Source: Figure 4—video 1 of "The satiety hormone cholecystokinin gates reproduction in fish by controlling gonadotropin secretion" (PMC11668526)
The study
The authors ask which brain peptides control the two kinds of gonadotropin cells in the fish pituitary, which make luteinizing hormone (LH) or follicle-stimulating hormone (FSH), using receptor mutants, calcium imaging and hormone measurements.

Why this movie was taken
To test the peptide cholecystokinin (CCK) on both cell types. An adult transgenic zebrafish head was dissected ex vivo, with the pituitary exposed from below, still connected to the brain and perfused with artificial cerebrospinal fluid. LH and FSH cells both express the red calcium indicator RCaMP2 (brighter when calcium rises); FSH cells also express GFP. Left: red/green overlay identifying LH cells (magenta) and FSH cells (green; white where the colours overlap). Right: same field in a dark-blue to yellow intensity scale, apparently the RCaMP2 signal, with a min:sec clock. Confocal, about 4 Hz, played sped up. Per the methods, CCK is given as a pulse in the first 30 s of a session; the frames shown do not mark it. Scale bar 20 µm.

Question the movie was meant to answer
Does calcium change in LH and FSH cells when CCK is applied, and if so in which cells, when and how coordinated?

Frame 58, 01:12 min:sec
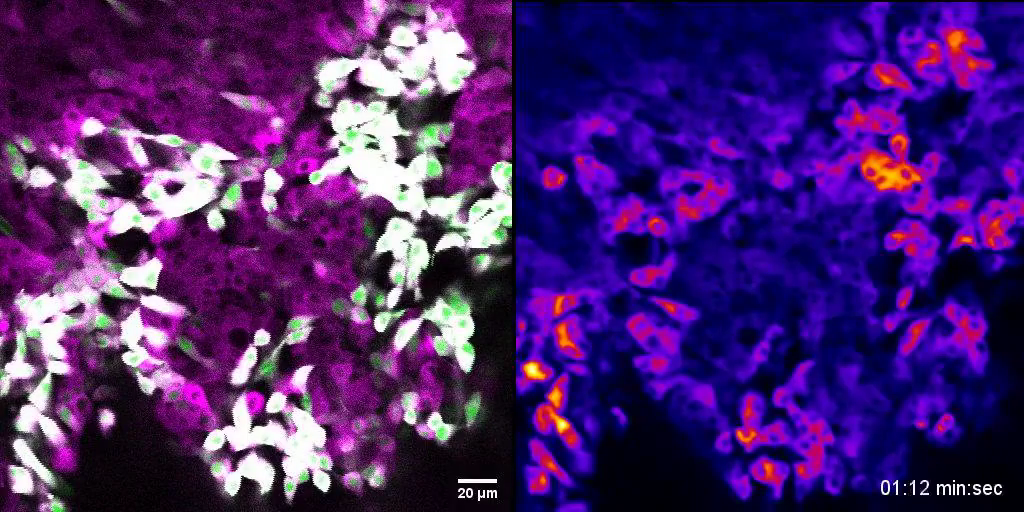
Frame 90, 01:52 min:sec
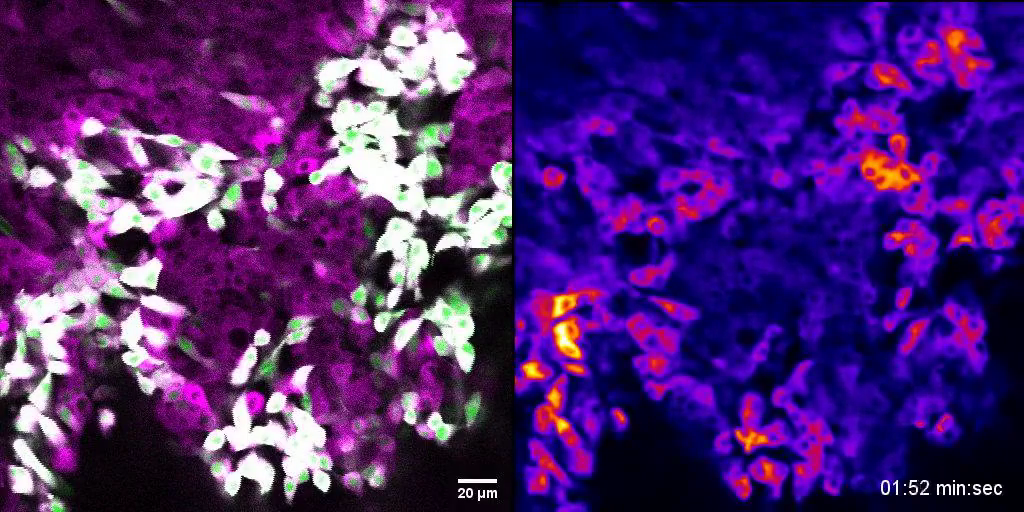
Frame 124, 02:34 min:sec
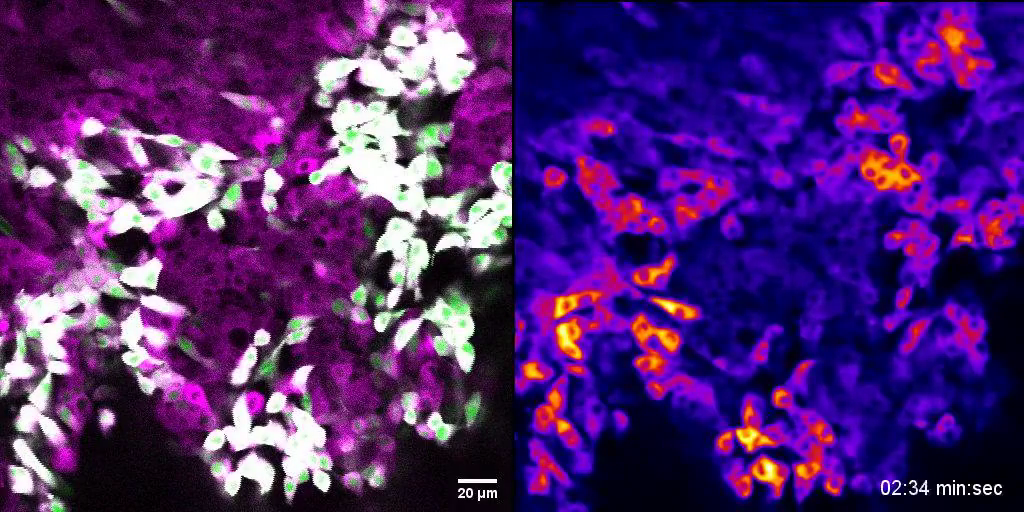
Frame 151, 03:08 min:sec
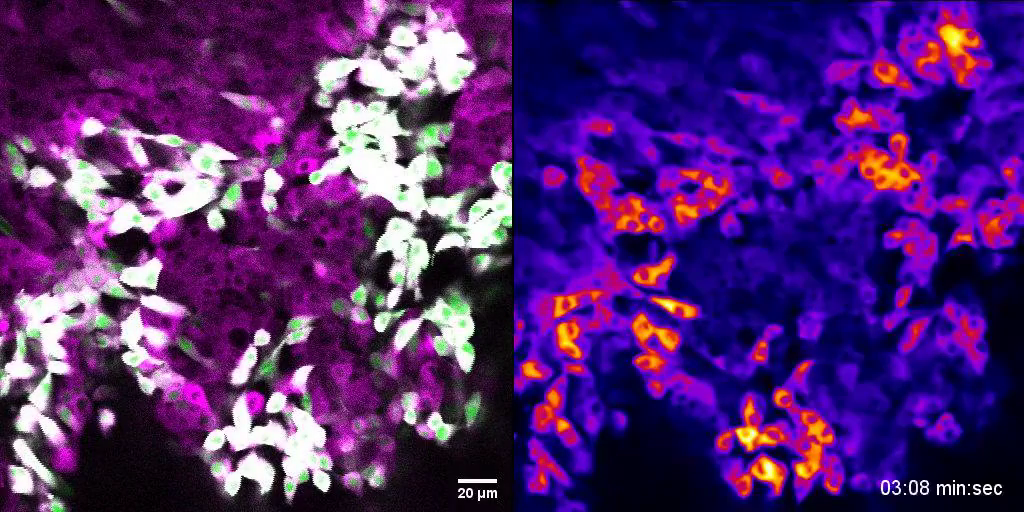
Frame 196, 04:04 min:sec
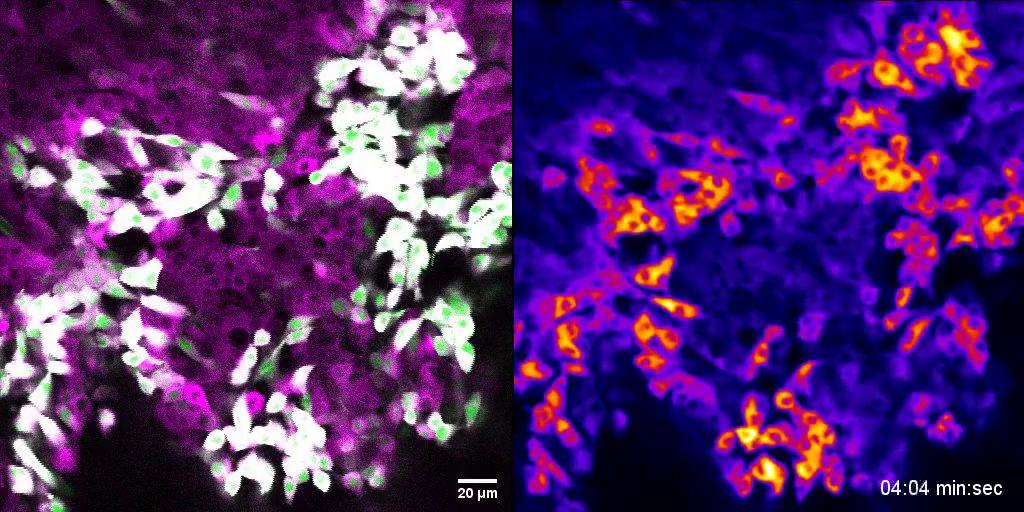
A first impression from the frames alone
FSH recruitment crosses the gland as a slow, stepwise sequence that does not simply follow distance. Seen: the lateral strand rises from about 00:50. The border group and the separate lower-edge cluster step up around 02:00-02:34. The cluster just beyond the strand ramps mainly from 02:41, and the opposite flank mostly at 03:25-04:05. From the scale bar, strand to flank is somewhat under 200 µm, so the apparent speed is of order 1-2 µm/s. Inference: this is far too slow for electrical spread. It could match peptide diffusing into tissue, but the lower edge preceding a cluster nearer the strand suggests several entry routes, differing receptor sensitivity or a paracrine relay.

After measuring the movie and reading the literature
Hormone cells switch on in sequence, not together
In the one CCK recording available, FSH cells of a fish pituitary switched on in a spatially ordered sequence lasting two to three minutes, from one side to the inner part of the other; uneven arrival of the peptide is the likeliest cause, but this was not tested.

The cause of this sequence cannot be settled here: the recording has no tracer, no marked flow direction and no blocker, and it is the only CCK movie. What can be settled is the timing.

The paper describes the FSH response to CCK as highly synchronized. After decoding the colour scale I timed half-rise in 113 FSH regions (of 129 segmented). All 48 flank regions respond after all 10 strand regions. Between them come the border group (125 s) and the outer lower edge (156 s); the flank medians are 211-236 s. Neighbours share timing (Moran's I 0.78), and the image does not drift.

The first reader's sequence is therefore real, with two corrections. It is continuous, not stepped. And the lower edge precedes the upper-left cluster in only 65% of region pairs (p=0.11). Distance from the strand is still an incomplete predictor (R2 0.56). Closeness to a last-reached inner-right point does better (R2 0.75; 87 of 113 regions within 30 s), but much of its advantage over a straight sweep comes from an early top-right corner.

Uneven arrival of hand-injected peptide is the likeliest cause, at about 60%. Late cells generally rise more slowly (38 of 39 late regions), and in one GnRH movie timing fitted to LH cells predicts FSH timing within a few seconds at the median. Several measurements do not fit neatly. Slowing is absent within the strand and the flank, late cells do not decay more slowly, and sparsely placed regions keep the smooth schedule less well than crowded ones (8 of 15 versus 76 of 98). Differing sensitivity could explain part of this. A relay, perhaps through stellate cells known to contact FSH cells in tilapia, remains possible but is not specifically supported. The GnRH comparison is imperfect because LH cells may be electrically coupled.

Staggered onsets are already plotted in Figure 4A for this field and a second fish, but are not mapped. Figure 5B shows only a mean trace. What is added is spatial order, and one point of method: the published index takes the best lag for each pair. Here the earliest and latest cells correlate at 0.14 without lag and 0.61 when shifted by about two minutes. In this movie the index measures shared shape, not simultaneity. Reversed flow with a co-injected dye would separate arrival from relay.

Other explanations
Regional or cell-level differences in CCK sensitivity, with or without uneven arrival: about 20% as the main cause. For: late cells are slower and smaller overall; within the flank amplitude falls with delay (rho -0.49); residual sd 23 s and residual Moran's I 0.21 around the smooth map. Against: residuals do not track amplitude (rho -0.05) and only marginally track rise time (rho 0.18, p=0.06); amplitude and baseline add nothing to a plane.

Paracrine relay or stellate-cell network: about 12%. For: 1-2 µm/s is a possible speed for a chemical relay; sparse regions being off schedule is compatible with local coupling (or with noisier small regions); stellate cells contact 90% of FSH cells in tilapia and form gap junctions (PMC4834476). Against: overall slowing with delay. No direct test is possible here.

FSH-FSH gap-junction wave: about 4%. Tilapia FSH output is not reduced by gap-junction blockers (PMC4815020); zebrafish not tested there.

Imaging artefact (motion, saturation, colour decoding, spontaneous activity): about 4%. Drift at most 0.3 px; early spontaneous transients are brief and excluded. Basal recordings passed the same test in 17 of 73 and 7 of 106 regions without significant spatial order (p=0.15, 0.24), but those small numbers give little power.

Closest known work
Nearest: PMC11668526 (source, opened), Fig 4A, same field: staggered FSH onsets are plotted. Left as new: their spatial order, speed, and the effect of the best-lag index.
PMC11211334 (passages opened): medaka FSH cells respond to perfused CCK-8s with rapid calcium rise, EC50 19 nM; no spatial timing in passages read.
PMC4815020 (passages opened): gonadotrope networks; tilapia LH output blocked by gap-junction uncouplers, FSH not; no CCK front.
PMC4834476 (passages opened): stellate-cell network contacting FSH cells in tilapia; no CCK.
PMC12574605 (passages opened): tilapia hormone release; no spatial timing found.
PMC13275923, PMC12550547, PMC11763773: search openings only.

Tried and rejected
- 'Sparse cells keep the schedule', from near-equal medians: withdrawn. Counts go the other way (8 of 15 vs 76 of 98 within 25 s, p=0.02).
- Slower rise with delay as a uniform signature: holds across the field and in two clusters, absent in strand and flank.
- Slower decay with delay: not found.
- 'Edge-first': withdrawn. Distance to visible dark edge adds little (R2 0.62 to 0.64, cross-validation worse); lower-left void alone R2 0.37.
- Radial and r-squared point-source models collapsed to the plane.
- Lower edge as a whole before upper-left cluster: 65% of pairs, p=0.11.
- LH sheet as arrival marker: changes of 1-4 scale units with drift, unusable.
- Second GnRH movie: 37 LH regions, 40-107 s (5th-95th percentile) over about 70 µm, 2 FSH regions; not usable for FSH.

